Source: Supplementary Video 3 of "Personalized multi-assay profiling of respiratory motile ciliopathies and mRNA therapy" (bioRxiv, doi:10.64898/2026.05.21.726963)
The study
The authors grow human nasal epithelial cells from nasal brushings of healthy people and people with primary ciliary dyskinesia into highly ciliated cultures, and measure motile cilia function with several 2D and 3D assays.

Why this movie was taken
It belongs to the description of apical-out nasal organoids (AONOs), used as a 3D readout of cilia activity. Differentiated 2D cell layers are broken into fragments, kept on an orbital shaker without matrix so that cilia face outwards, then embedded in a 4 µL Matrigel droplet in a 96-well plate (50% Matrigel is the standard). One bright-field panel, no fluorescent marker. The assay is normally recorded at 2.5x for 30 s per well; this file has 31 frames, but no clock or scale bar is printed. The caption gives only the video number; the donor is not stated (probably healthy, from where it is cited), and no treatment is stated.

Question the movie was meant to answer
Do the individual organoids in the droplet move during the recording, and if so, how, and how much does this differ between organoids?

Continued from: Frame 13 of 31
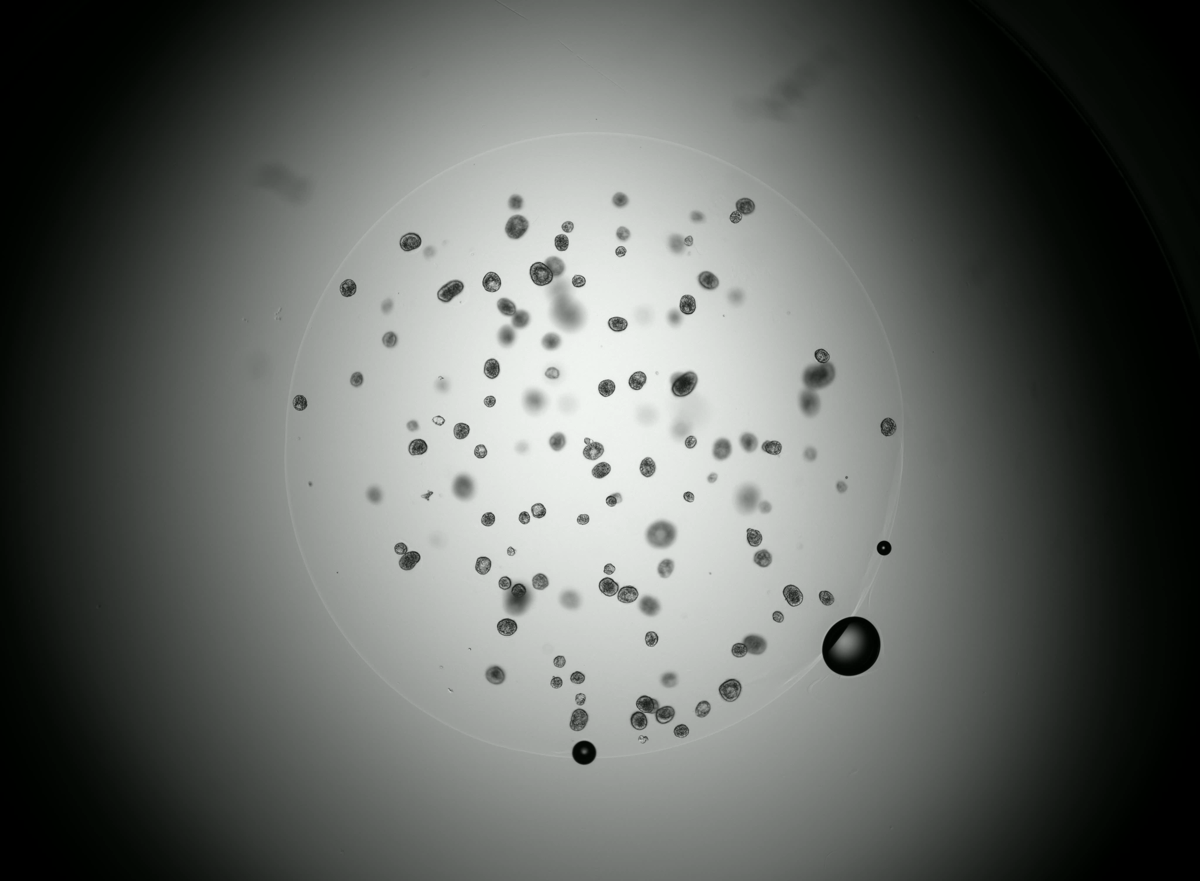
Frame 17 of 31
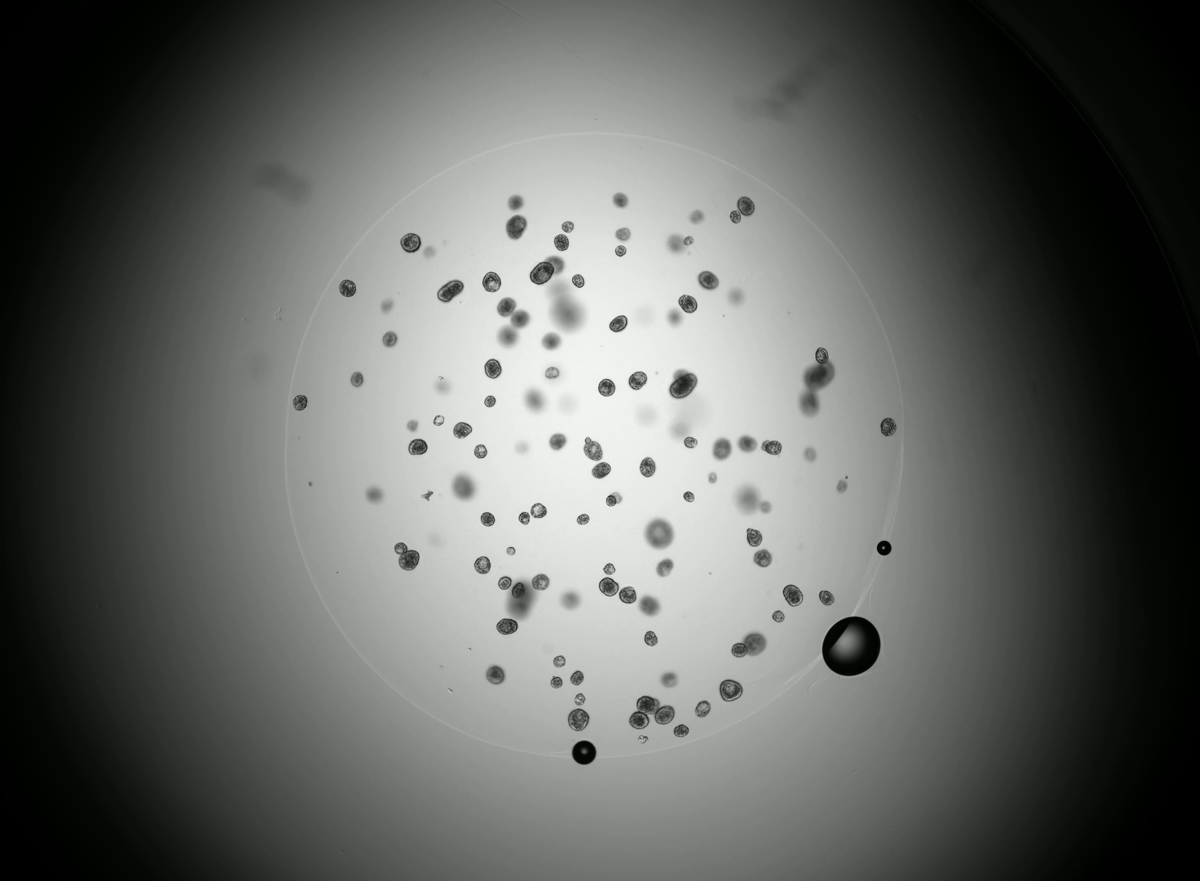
The ciliary drive shows no sign of flagging past the middle of the recording. The two-lobed organoid right of the droplet's centre completes another apparent four-frame turn: its small lobe goes from behind the large lobe to its upper right, lower right and lower left, before the body foreshortens again. Its axis therefore still looks stable, as a fixed ciliary pattern would predict.

The large oval near the top and the large blurred one at the lower left also come near to repeating views after three frames, but more loosely than the blurred organoid near the large bubble. Shared drive through the gel is unlikely, because the sharp neighbour touching that last organoid does not turn at all, and the small organoids around the lower-left one turn to rhythms of their own. Similar torque-to-drag ratios are possible, but half-turns of alike ends or sparse sampling could also make unequal speeds look equal.

The elongated organoid remains fixed, so its lack of turning is lasting rather than a brief pause. The touching pair's larger member rises further and then looks shorter and rounder, as if its long axis were tipping out of the focal plane.

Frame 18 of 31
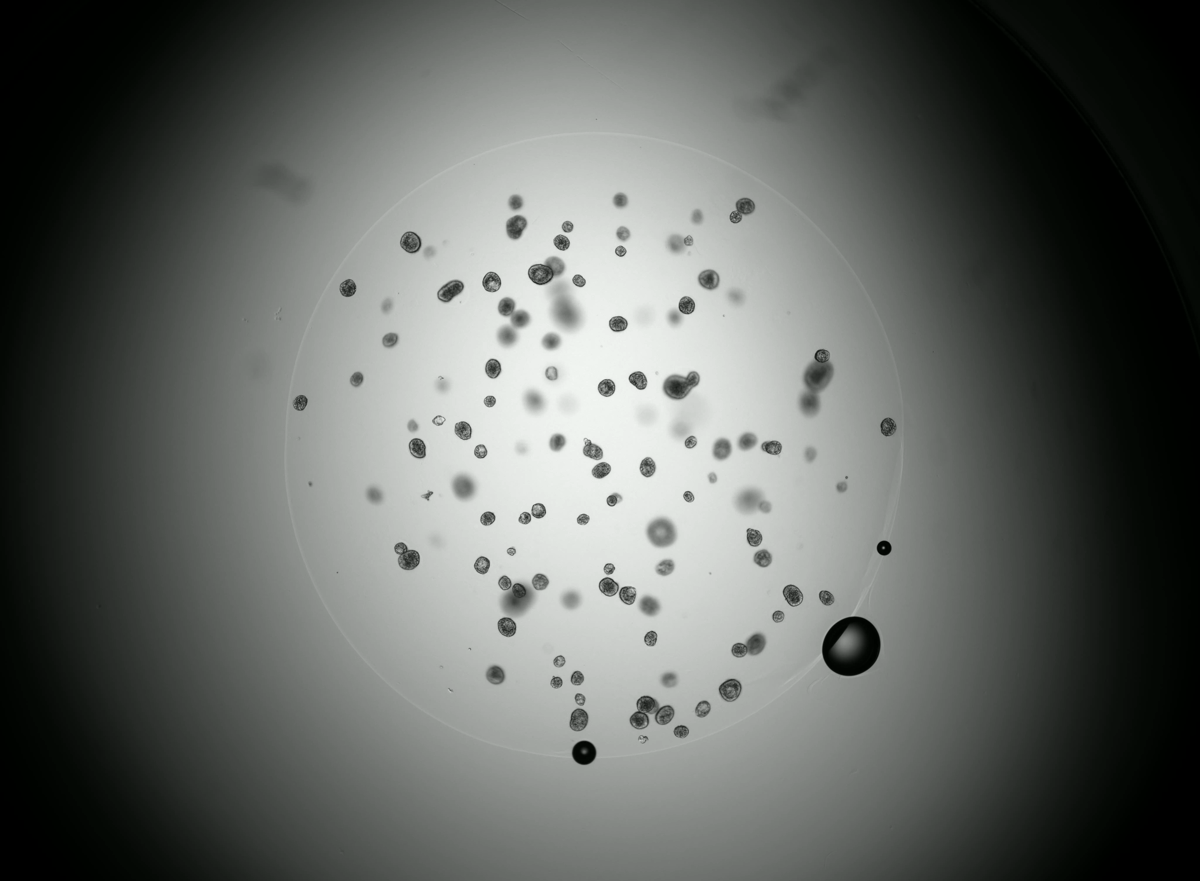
The cilia carry the two-lobed organoid right of the droplet's centre into its next apparent four-frame turn, and the body now shows how it is built. Its small lobe swings out from behind the large one to the upper right, as it did four frames ago, and a short, narrow waist links the two in an apparently continuous outline. This strengthens the case for one joined body over two neighbours. The waist may be left from two epithelial fragments that fused incompletely on the shaker, or from one that folded unevenly as it closed. Cilia on the outlying lobe would push on a longer lever arm, but the lobe also adds drag, so its net effect on speed is unclear.

Elsewhere, the large oval near the top turns nearly level, and the blurred organoid near the large bubble goes from round to narrow, continuing its rhythm. The elongated organoid again does not move. The touching pair's larger member, now seen nearly end-on, changes only a little in this one interval.

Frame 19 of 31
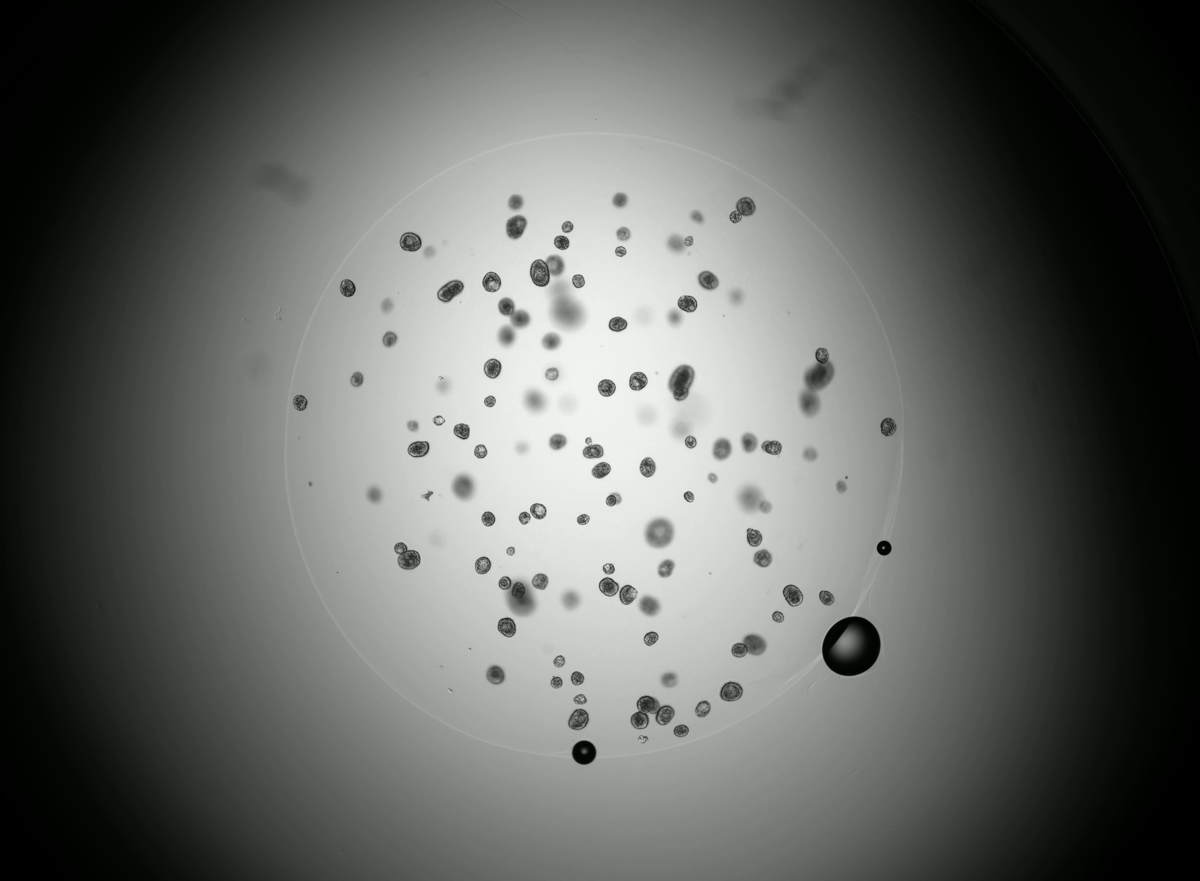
The cilia keep turning each organoid on its own schedule, and this interval separates joined bodies from mere neighbours. In the two-lobed organoid right of the droplet's centre, the small lobe swings from the upper right to below the large lobe, whose long axis steepens with it, broadly as its four-frame cycle predicts. The waist is now hidden because the lobes overlap in projection, so the body is again probably tipping through depth, not contracting.

By contrast, an organoid near the droplet's centre rolls from tilted to level while a tiny bilobed body stays beside its upper edge and shows a different face of its own. In earlier frames the tiny body changed face out of step with its host. It is therefore probably a separate particle or small organoid in the gel, turned by its own cilia or spun by the larger organoid's local ciliary flow, but not carried round with it.

The large oval near the top turns from level to upright, and the blurred organoid near the large bubble swings to level, continuing its rhythm. The elongated organoid holds its orientation, while the touching pair's larger member begins to lengthen again from its rounded view.

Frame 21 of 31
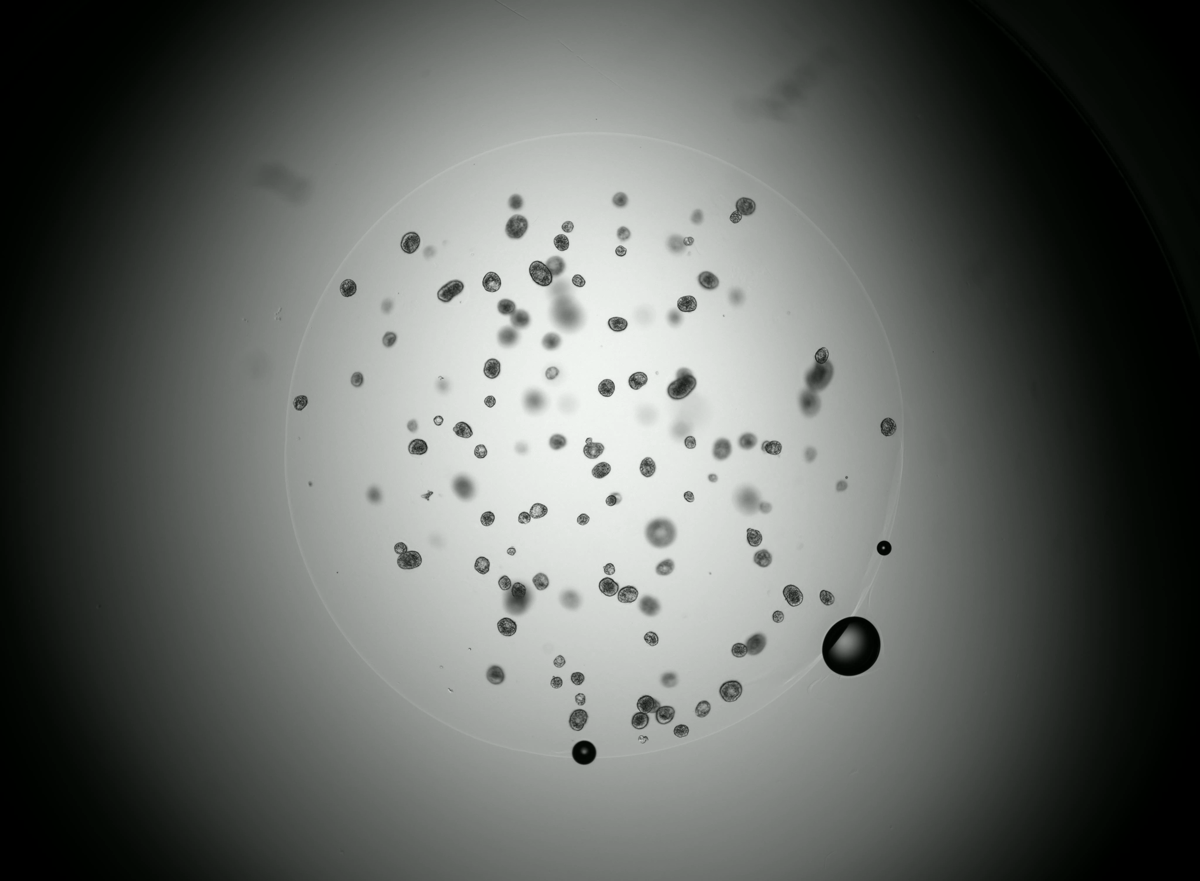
The cilia bring the two-lobed organoid right of the droplet's centre through its expected turn for another cycle. Its small lobe swings from below the large lobe to the lower left. The body then becomes more compact, with a blurred bulge showing behind a sharper oval, as if one lobe is passing over the other in depth. That fits rigid tipping about an oblique axis better than contraction.

The blurred organoid near the large bubble goes from level to round to narrow, on schedule. The large oval near the top goes from upright to nearly level to steeply tilted, not back to the nearly level view of three frames ago, so it has no strict three-frame rhythm and probably its own torque and drag.

The knobbed organoid at the right, which has shown almost one face since frame 5, turns a different face in frame 20 and is back in frame 21. It is not locked in the gel; a brief wobble in near-whole turns between frames would explain this, as would a short slip.

The elongated organoid holds still. In the touching pair, the larger member lengthens into a level oval while the smaller keeps its pose, so its slow turn goes on.

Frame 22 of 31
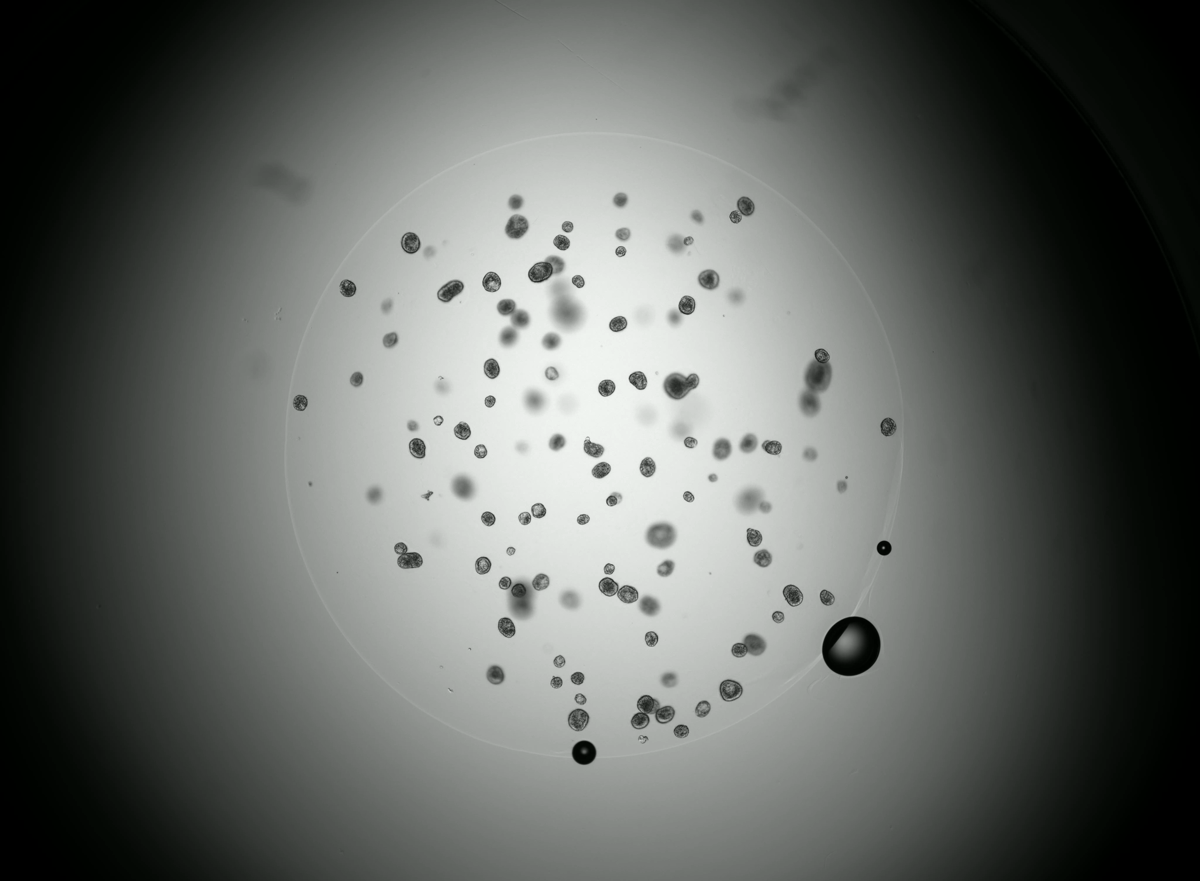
The cilia return the two-lobed organoid right of the droplet's centre to the pose it held four frames ago, with its small lobe out to the upper right and the narrow waist exposed again. The waist disappears and returns with the turn, so it is a fixed feature of the epithelium and not a transient pinch, and the apparent four-frame rhythm still shows no slowing.

The larger member of the touching pair at the lower left goes from an oval to a level, indented, two-lobed outline, while the smaller keeps its pose. It reached this view by way of a steep and then a nearly round one, not by swinging straight back, so slow turning about a tilted axis fits better than rocking. Contact with a neighbour does not lock it.

The large oval near the top swings from steeply tilted to nearly level, and a pale-centred, blurred organoid below the droplet's centre goes from round to a wider oval, probably by tipping. The elongated organoid still holds its orientation.

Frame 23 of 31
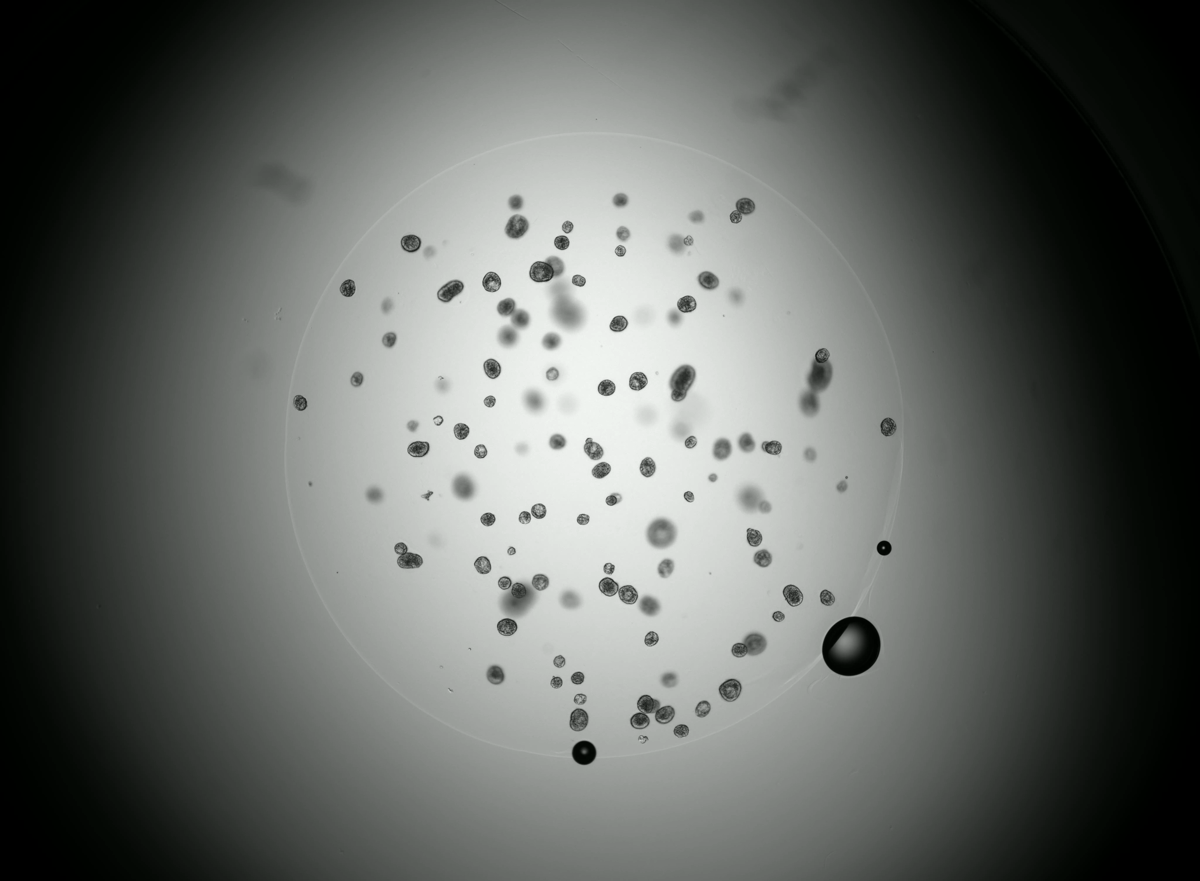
The cilia turn the two-lobed organoid right of the droplet's centre where its rhythm predicts. Its small lobe swings from the upper right to below the large lobe, whose long axis steepens with it, close to the pose of four frames ago. This keeps supporting steady torque from a stable ciliary pattern.

Near the droplet's centre, an organoid again swings, from tilted to more upright, while the tiny body at its upper edge changes face without being carried round, so the two are very probably separate. The pale-centred, blurred organoid below the centre returns from a wide oval to a round ring, as a somewhat flattened, possibly hollow body would when turning face-on. Rocking and a half-turn would look alike here, and defocus may exaggerate the ring.

The large blurred organoid at the lower left goes from upright to tilted among neighbours turning to their own rhythms. At the lower right, a small oval that had hardly changed until about frame 19 keeps swinging to a new face, so either its grip on the gel has slipped or its drive has changed; turns hidden between frames are also possible. The touching pair's larger member goes on turning slowly, and the elongated organoid still holds its orientation.

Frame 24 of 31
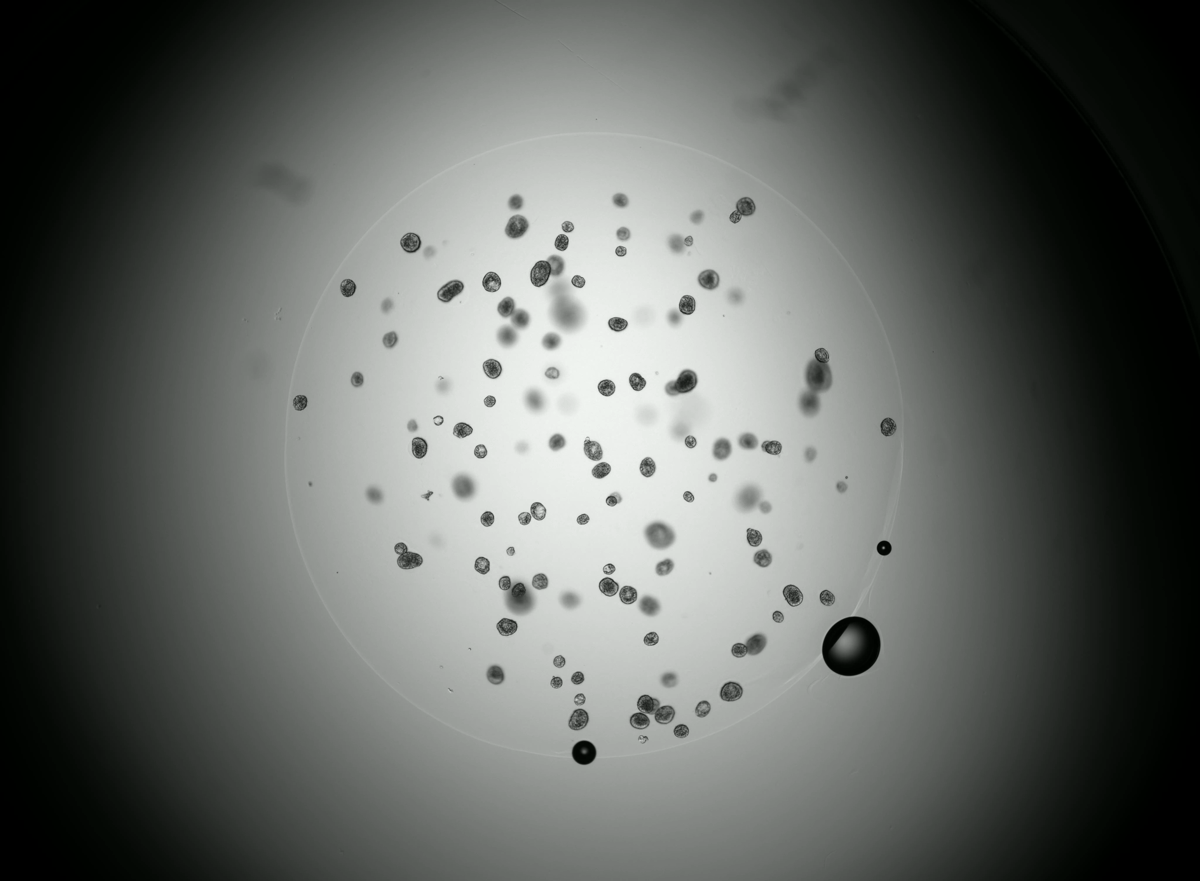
The cilia swing the two-lobed organoid right of the droplet's centre into the next phase of its four-frame rhythm. Its small lobe moves from below the large lobe to its lower left and blurs while the large one stays sharp, so the small lobe has left the focal plane, as an oblique rotation axis predicts.

The pale-centred organoid below the centre goes from a round ring back to a tilted oval, so its views have alternated for three intervals. That fits repeated half-turns of a flattened body, but rocking or sparse sampling would look the same. The blurred organoid near the large bubble is narrow again after three frames, keeping its own rhythm.

At the left, an oval swings from level to upright, and the large oval near the top becomes upright too. At the lower left, the small organoid overlying the large blurred one goes from round to narrow in place while the large one shortens, so two overlapping organoids change independently. The small oval at the lower right is still swinging to a new face. The elongated organoid still holds its orientation.

